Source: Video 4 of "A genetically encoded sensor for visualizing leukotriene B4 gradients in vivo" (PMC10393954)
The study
The authors build GEM-LTB4, a green fluorescent sensor based on the human LTB4 receptor BLT1, and test it in cultured cells, with mouse neutrophils and in living zebrafish larvae. LTB4 is a lipid that attracts leukocytes.

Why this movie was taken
It tests the sensor after sterile tail fin wounding, apparently without added arachidonic acid or ionophore. Anaesthetised larva, 3-4 days old, in normal E3 medium; spinning disk confocal. Basal epidermal cells express the sensor (krt19 promoter) and a membrane-targeted red protein, mKate2, for normalisation. Left: GEM-LTB4, green, brighter when LTB4 binds. Middle: green/red ratio in pseudo-colour (no colour bar in the frames supplied; warmer colours presumably mean a higher ratio). Right: brightfield (BF), to view tissue and leukocytes; no leukocyte marker. The file opens with a title card. A white circle on the left panel is an added annotation. Filming starts about 20 min after wounding and lasts 6 h; clock presumably h:min:s. Frame interval not given. Scale bar 50 µm.

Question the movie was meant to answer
Does the sensor signal in basal epidermal cells change after wounding, and if so when and where relative to cells seen in brightfield?

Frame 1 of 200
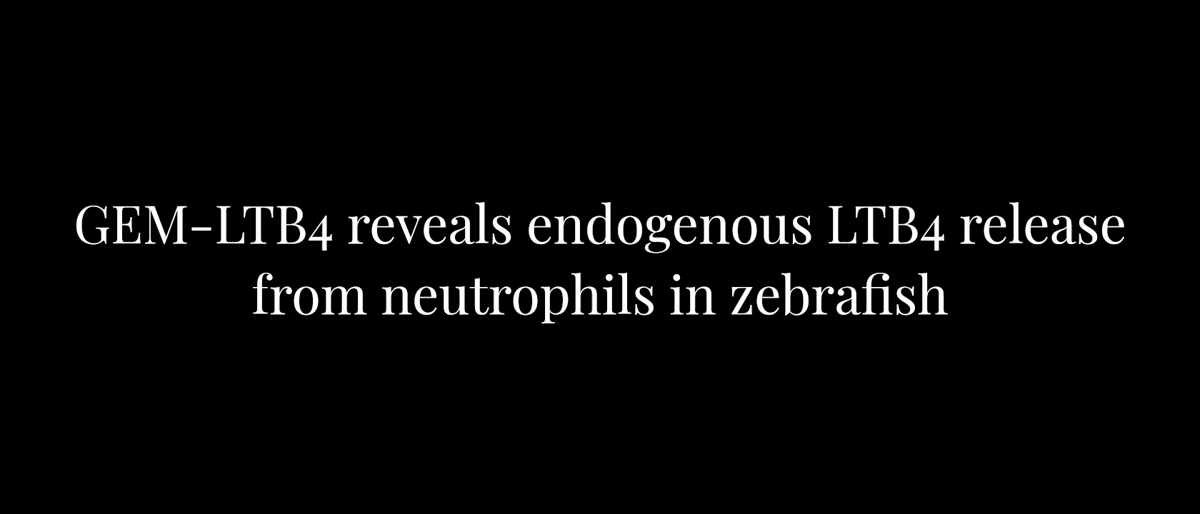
The system is the wounded tail fin of a zebrafish larva, where a thin two-layered epidermis covers a core of mesenchymal cells and patrolling leukocytes can crawl in. In other work, tissue damage raises calcium and activates phospholipase A2, which frees arachidonic acid from membranes. Neutrophils convert it through 5-lipoxygenase and LTA4 hydrolase into LTB4, which diffuses to the receptor BLT1 on nearby neutrophils. Because those cells can make more LTB4 in turn, the signal relays outward and can gather them into swarms.

Here the basal epidermal cells serve as the detector, not the presumed source. They carry GEM-LTB4, whose BLT1-based receptor brightens when it binds the lipid, so they should report LTB4 arriving at their surface. Dividing by membrane mKate2 corrects for uneven expression, tissue thickness and movement. The test is demanding, since apparently no arachidonic acid or ionophore boosts synthesis and the fin must make its own LTB4.

The fin's state cannot be judged yet, because this frame is only a title card. Its claim of release from neutrophils is the authors' conclusion. With no leukocyte marker, the movie itself can show where and when the sensor responds relative to cells in brightfield, but it cannot by itself identify the source.

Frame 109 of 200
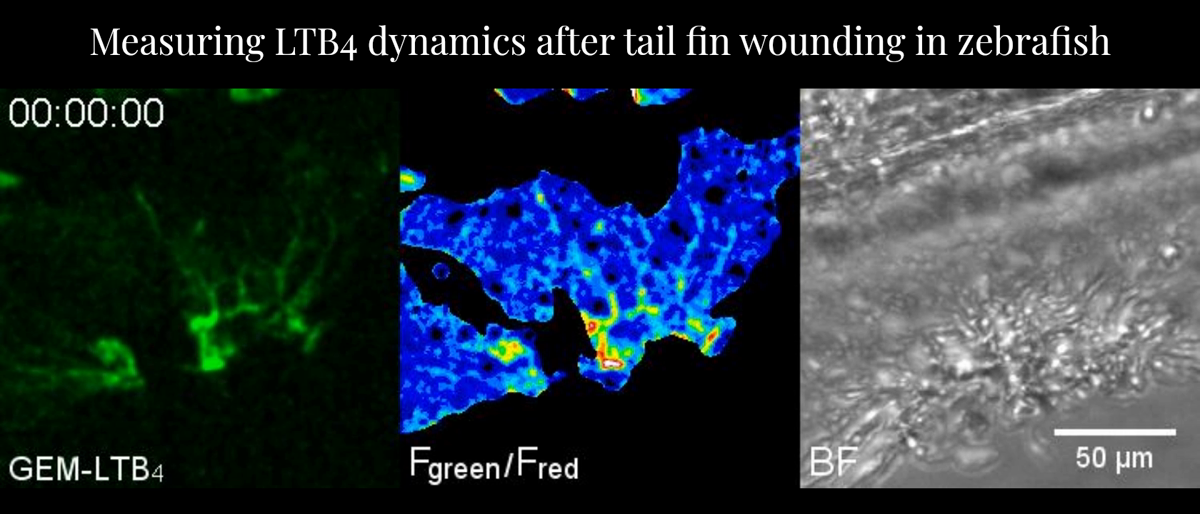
About 20 minutes after wounding, at clock zero, most of the labelled basal epidermis reports little LTB4: its green/red ratio is low (assuming the usual colour order), including in cells well back from the wound. Without a pre-wound image, an earlier transient cannot be excluded. Small dark holes in the ratio sheet are probably nuclei, where membrane-bound reporters are absent, while larger gaps probably lack enough expression to measure.

The highest ratios lie in a few patches and branching processes near the ragged margin. They may mark local LTB4, but their fine, tree-like form suggests membrane folds, pigment or mesenchymal cell autofluorescence, or uneven trafficking of the two proteins. One time point cannot separate these; a real LTB4 signal should rise or fall across neighbouring cells.

Brightfield shows disordered, fibrous tissue at the margin, probably contracted epidermis and disturbed actinotrichia, the fin's collagen-like rods. No leukocyte cluster can be identified confidently there, so this frame serves as the baseline.

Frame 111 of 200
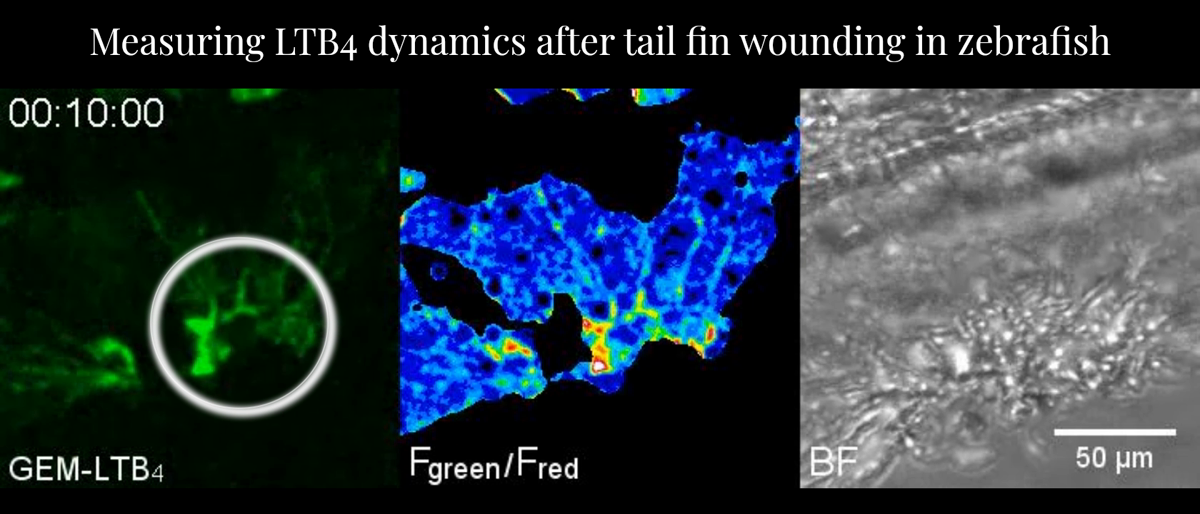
About 30 minutes after wounding, the basal epidermis still gives no clear sign of an LTB4 wave. The green/red ratio stays low across most of the sheet, and the same few margin patches remain high. If LTB4 were spreading from a source, neighbouring cells should brighten in a graded zone, and none do. The added circle shows where to look, but is not itself evidence of a response.

The wound-edge tissue is what changes. The brightest branched structure becomes a more compact column, the finer processes beside it blur or fade, and the measurable sheet retreats around a gap next to it. Brightfield shows the fibrous margin rearranged too. Epidermal contraction and shifting folds probably explain this better than ligand binding, although slightly higher ratios in the column and the neighbouring patch leave a small local LTB4 rise possible. No leukocyte can be confidently followed into the circled region, so the sensor cannot yet be tied to arriving cells.

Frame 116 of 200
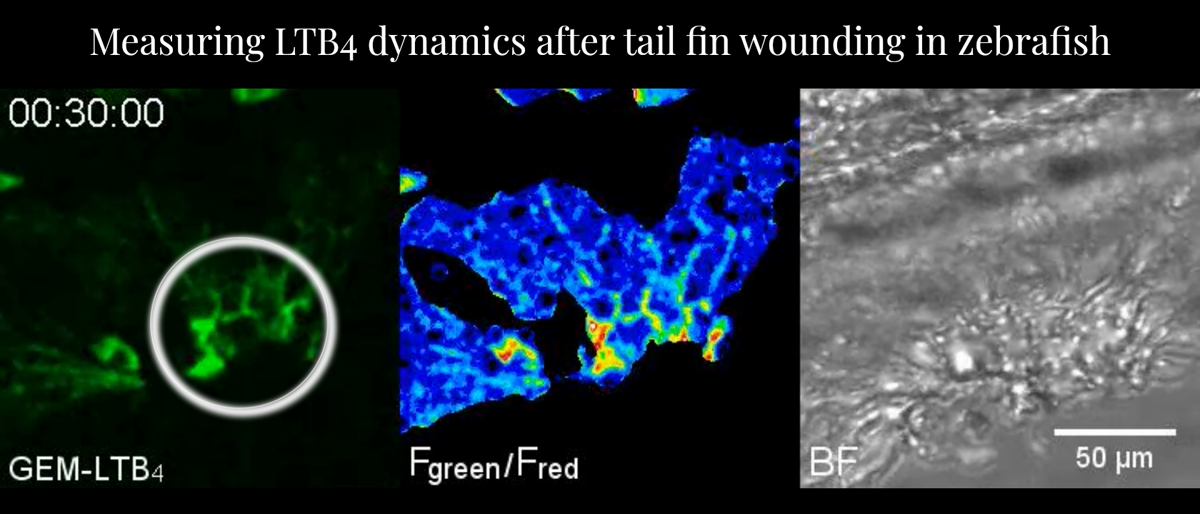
The circled margin gives an uneven hint of a local sensor rise at about 50 minutes after wounding, while basal cells farther back stay low. On the side of the circle away from the column, GEM-LTB4 brightens along branching lines, and the green/red ratio climbs with it, first along the edge and then into branches reaching inward. Averaged over the whole circle, however, raw GEM-LTB4 gains only slightly and the ratio merely returns to its opening level after dipping ten minutes earlier, so this is still mainly a redistribution.

Local LTB4 binding is possible, but the response follows thin branches rather than grading across whole cells, and the column's peak falls as its upper part rises. Refolding membranes or autofluorescent cells moving into focus therefore remain strong alternatives. The margin is still remodelling: the thin epidermal bridge across the gap breaks, and an edge patch separates from the measurable sheet.

In brightfield, a small granular body lies in the fin behind the margin. Similar bodies were there in the opening frames, in other places, as crawling leukocytes would be, but ten-minute sampling cannot show that they are the same cells or link them to the signal.

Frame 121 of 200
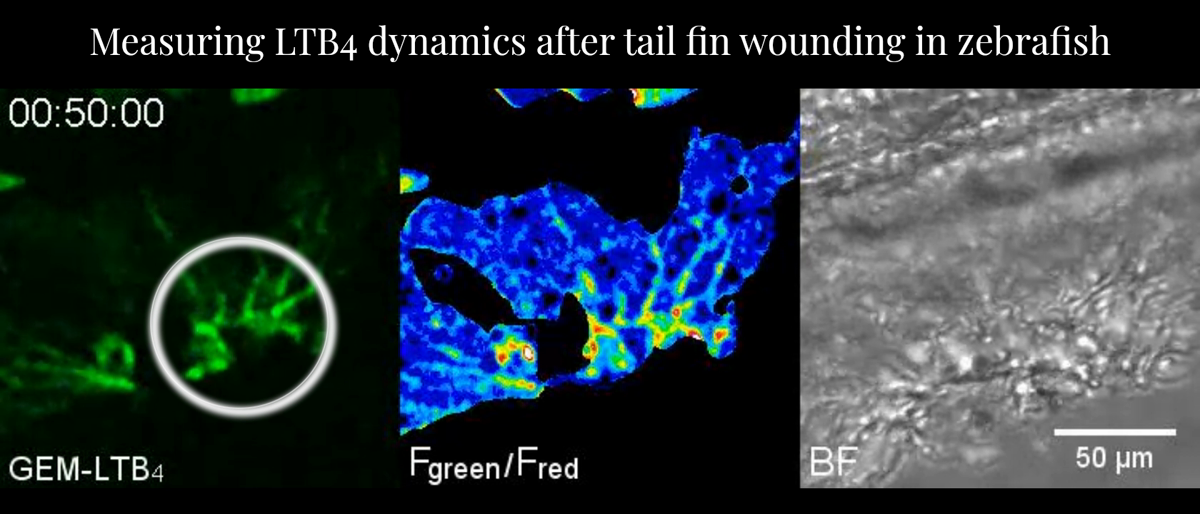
The wound-margin signal shifts and redistributes by about 70 minutes after wounding, but it does not spread as an LTB4 wave. The column's peak weakens. A neighbouring branch peaks ten minutes before the current frame, then fades as new maxima appear farther along the edge. The patch across the gap also reaches its highest ratio so far, in one small spot beside the gap. Basal cells behind the margin stay low.

The branches now form straighter lines fanning inward from the wound. Diffusing LTB4 should lift neighbouring cells together, with their membrane-rich borders brightest, so isolated lines more likely follow tissue architecture: epidermal folds under wound tension, or mesenchymal processes along actinotrichia. Brief local LTB4 pulses remain possible, since ten-minute sampling could miss their rise and fall.

The epidermal bridge and the edge patch reconnect, so their earlier break and separation may have been thin tissue dropping below the measurable level rather than true rupture. The granular body behind the margin is gone in brightfield; a leukocyte crawling away or a focus change would both fit, and it cannot be tied to the signal.

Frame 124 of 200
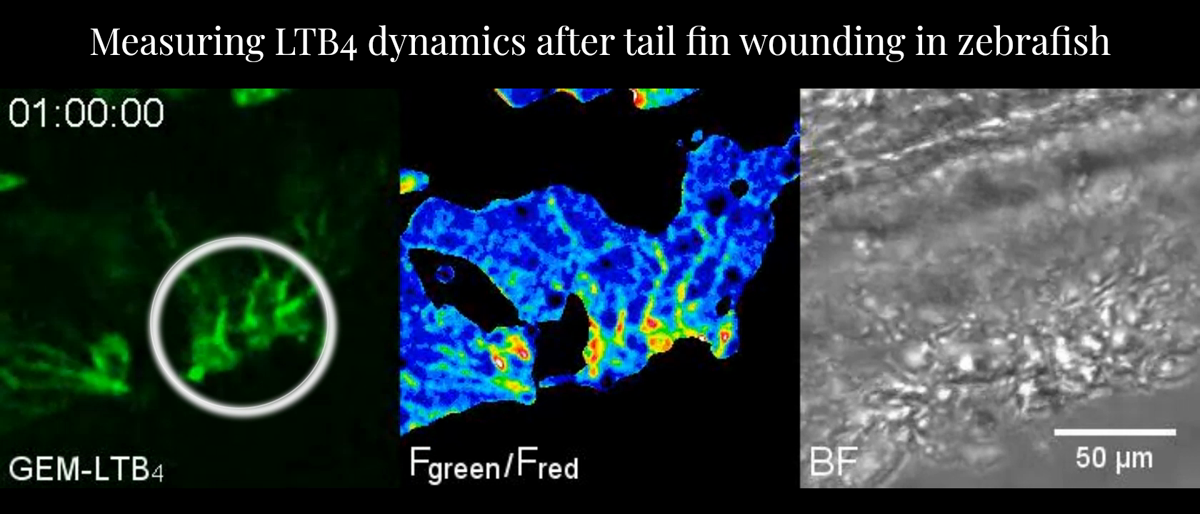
About 80 minutes after wounding, the sensor signal makes its first broad rise. Averaged over the circled margin, raw GEM-LTB4 gains about a tenth within ten minutes and stands roughly 30% above the opening frames, and the green/red ratio reaches its highest mean so far. The column beside the gap regains a high ratio along its length, so its earlier weakening was a fluctuation rather than a lasting decline. The neighbouring short branch and the patch across the gap rise too, while parts of the lines farther inward fade.

Because raw GEM-LTB4 and the ratio climb together, loss of mKate2 alone cannot explain this, and LTB4 reaching the margin becomes more plausible. A rounded high-ratio lobe among the branches is also closer in shape to what ligand at a cell surface might produce, though a rounding or contracting cell would fit. Against a purely local source, basal cells well behind the margin lift slightly in the same ten minutes, so a change of focus or illumination across the whole field may contribute.

Brightfield shows more bright granular bodies along the margin, and a close pair deeper in the fin. They could be gathering leukocytes or rounded damaged cells, but the surrounding texture changes too, so a focus shift may contribute.

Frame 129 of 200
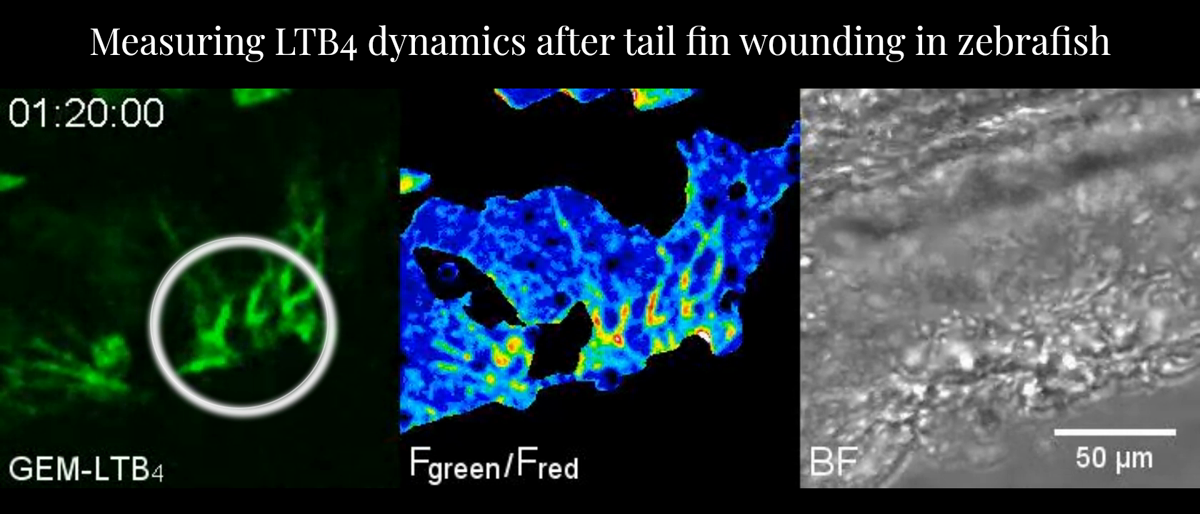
At about 100 minutes after wounding, the high sensor ratios at the margin redistribute along the branches instead of spreading between basal cells. The rounded lobe is gone within ten minutes of the last note, so it now offers little support for sustained local LTB4. The column peaks in its upper part, then weakens and becomes one arm of a V with the neighbouring branch, while the patch across the gap declines. Farther along the edge, lines extend inward, and raw GEM-LTB4 strengthens there too, so loss of mKate2 alone is unlikely to explain them.

A rounded, probably nucleated cell bulges from the edge beside these branches yet keeps a low ratio. Freely diffusing LTB4 should reach it as well, although poor sensor trafficking could mute its response. Shifting folds or processes therefore still fit better, with short pulses possible.

In brightfield, bright granular bodies become fewer and the margin looks more fibrous, giving no clear sign of a growing leukocyte cluster.

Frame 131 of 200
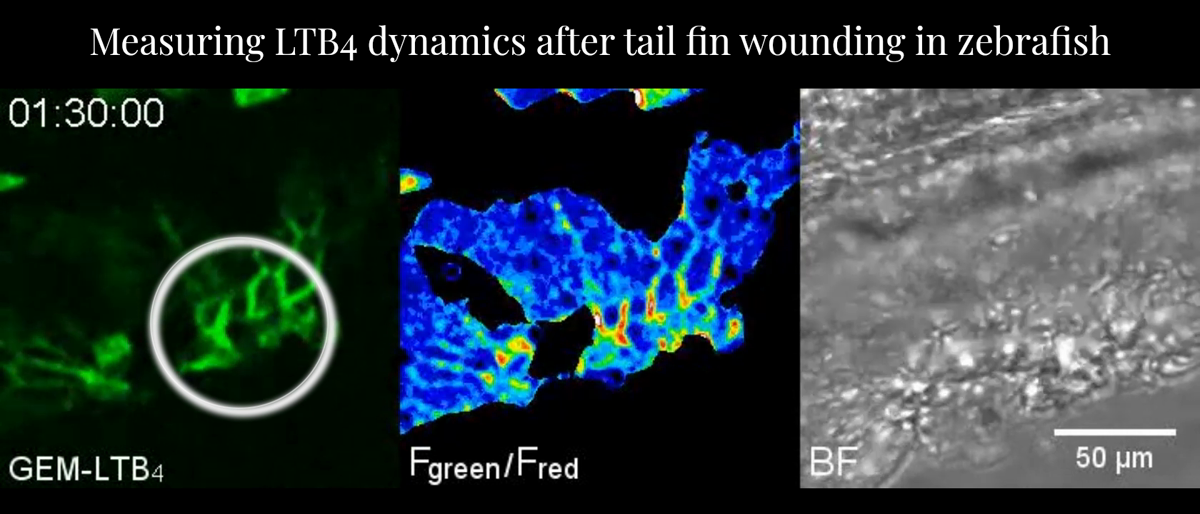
The wound margin regains a modestly higher GEM-LTB4 ratio by about 110 minutes after wounding, again along lines and without spreading back through the fin. Both arms of the V beside the gap rise, as does the patch across the gap, while a hotspot farther along the edge shrinks and the inward crossing lines fade. This mixed pattern argues against one advancing LTB4 front.

Several lines now frame low-ratio, cell-sized areas, some with dark centres that are probably nuclei. They may therefore follow borders between basal cells, where membranes overlap or fold, as well as the processes suggested earlier. LTB4 held in narrow spaces between cells could also raise the ratio there, but uneven distribution of sensor and mKate2 remains possible.

The bulging edge cell flattens and the thin bridge breaks up, consistent with continued wound-edge remodelling. In brightfield, a granular body appears behind the margin, possibly a leukocyte, but it does not coincide with the rising lines.

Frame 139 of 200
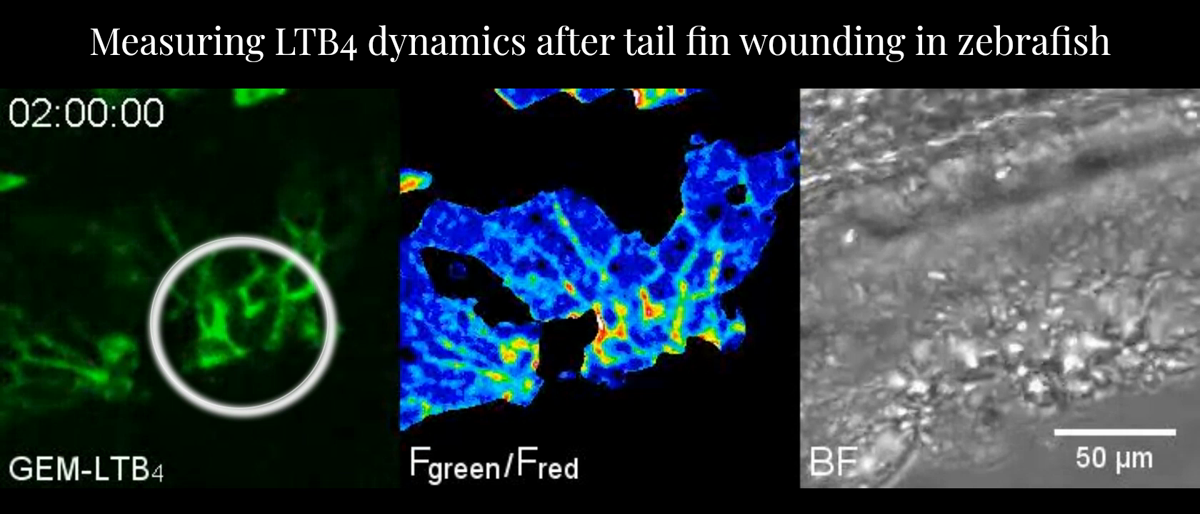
Basal epidermis at the wound margin reaches its highest average sensor ratio so far at about 120 to 130 minutes after wounding, then drops by about 140 minutes. Raw GEM-LTB4 in the circle follows, standing about 40% above the opening frames before falling back slightly. Both signals rising and falling together would fit LTB4 reaching the margin for tens of minutes. But bright cells more than 100 µm from the wound, toward the trunk, have also gained ratio since the start, so a change across the whole field is not excluded.

Within this plateau the peaks still sit on fixed lines. The arm beside the gap stays high throughout, while its partner in the V fades. A line farther along the edge peaks around 130 minutes and has dropped ten minutes later, as a short segment on another inward line stays high. Fine lines now link into a more continuous mesh around low-ratio cells, strengthening the cell-border interpretation for part of the pattern. The longer, straighter lines still probably follow folds or processes.

In brightfield, granular bodies behind the margin change place within ten minutes, and small bright ones now lie deeper in the fin. Crawling leukocytes are plausible, but sampling is too sparse to track them. The bright bodies at the margin also look more distinct; recruited leukocytes, cell debris or refocusing could explain this, and no sensor halo surrounds them.

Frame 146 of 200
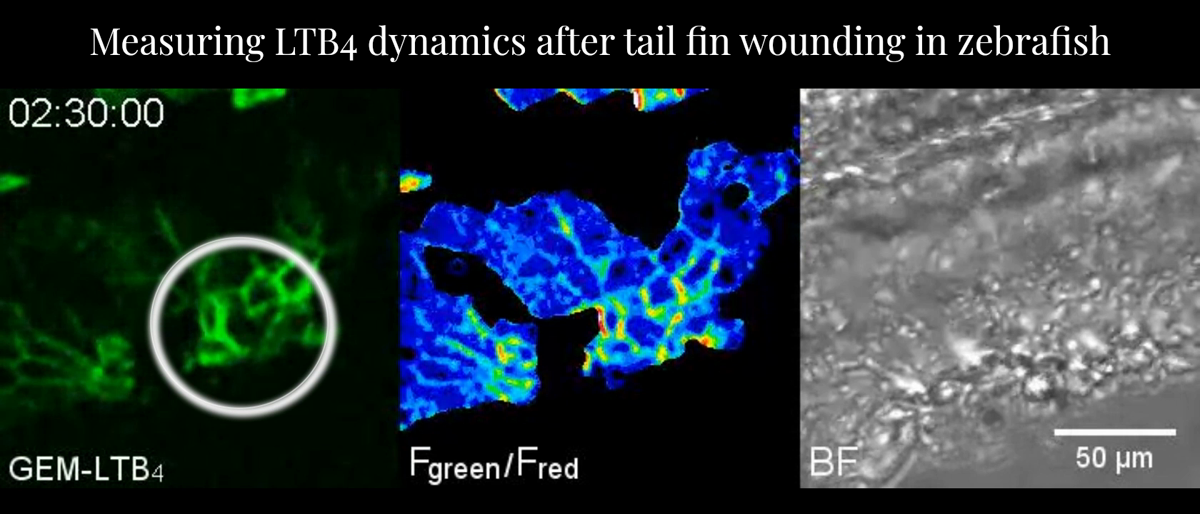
Basal cells at the wound margin show no LTB4 wave by about 170 minutes after wounding. Instead, their outlines emerge as a clearer polygonal mesh. Raw GEM-LTB4 strengthens in the part of this mesh away from the gap, yet the ratio there does not rise to match, so mKate2 has probably strengthened too. More membrane in focus, through overlap or folding at cell borders, explains that better than ligand binding. Some of the longer lines I assigned to folds or processes now look like shared cell borders.

The arm beside the gap keeps a high ratio, while the short segments next to it cool. A line farther along the edge peaks about ten minutes before the current frame, then weakens and fragments. A brief LTB4 pulse there remains possible.

In brightfield, small granular bodies multiply at and behind the margin. Many look small for whole neutrophils, so debris or vesicles may be mixed with leukocytes, and a focus shift probably contributes. The sensor ratio does not rise broadly with them.

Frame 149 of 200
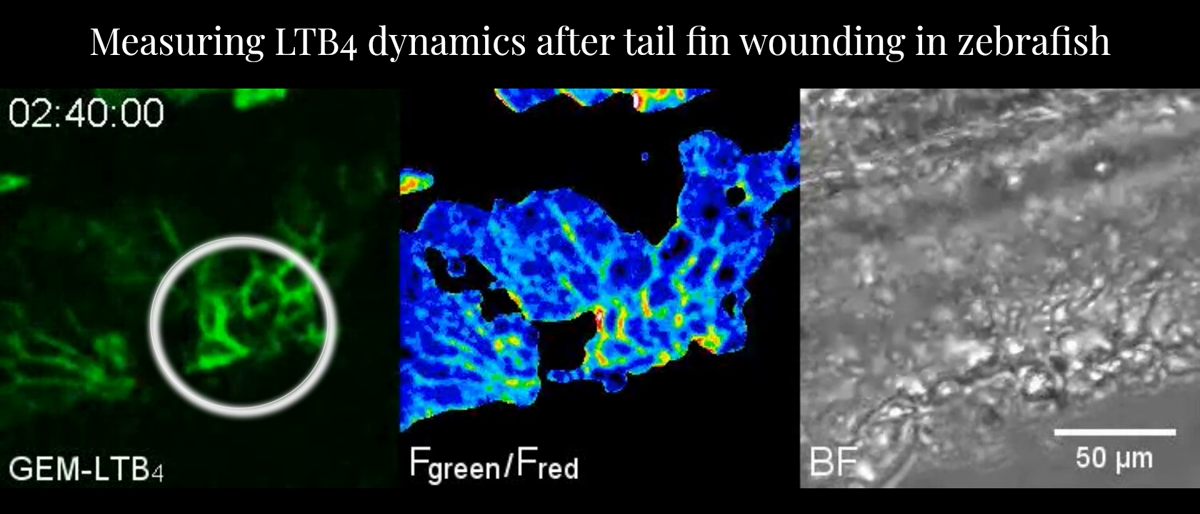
Basal epidermis at the wound margin keeps remodelling about three hours after wounding, while its sensor ratios mostly reshuffle along cell borders already outlined. The borders nearest the gap stay high: the main arm remains the peak and its partner becomes more continuous, but several borders farther inward cool. The patch across the gap also weakens. An LTB4 source strong enough to flood the margin should lift neighbouring cell surfaces together, so this again favours membrane overlap or folding, with brief local pulses still possible.

A thin, low-ratio extension now reaches from the margin toward the tissue across the gap, and another strand encloses a small opening at the opposite end. These could be protrusions from cells resealing the edge, or thin tissue becoming measurable, as the earlier bridge probably did.

In brightfield, the margin looks more fibrous and its granules less distinct, probably partly from refocusing. A small round body stands out deeper in the fin; it could be a leukocyte, but the basal cells show no matching response.

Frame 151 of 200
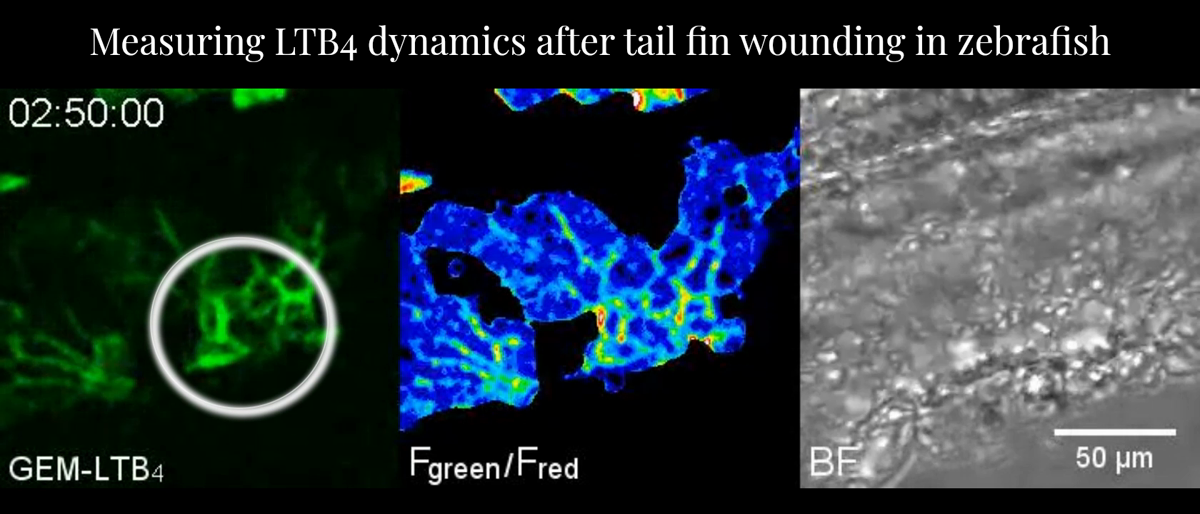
Basal epidermis at the wound margin again shows its highest sensor ratios along cell borders, with no LTB4 field spreading through the sheet, about 190 minutes after wounding. One border away from the gap strengthens and joins its neighbours, while another about one cell nearer the gap cools. Raw GEM-LTB4 also brightens around the strengthening border, so brief local binding is possible. But the cell faces between borders stay low or drop slightly, which makes the mesh sharper and still fits changing membrane overlap or focus better. The patch across the gap regains some high-ratio lines.

The low-ratio extension toward that patch shrinks to a short point within ten minutes, so it has not resealed the gap; retraction or thin tissue becoming unmeasurable would both fit. Two small openings farther back merge, probably for the latter reason.

In brightfield, the small round body deeper in the fin is no longer distinct and a loose group of granular bodies appears elsewhere behind the margin. Leukocyte movement or refocusing could explain this, and no broad sensor rise accompanies it.

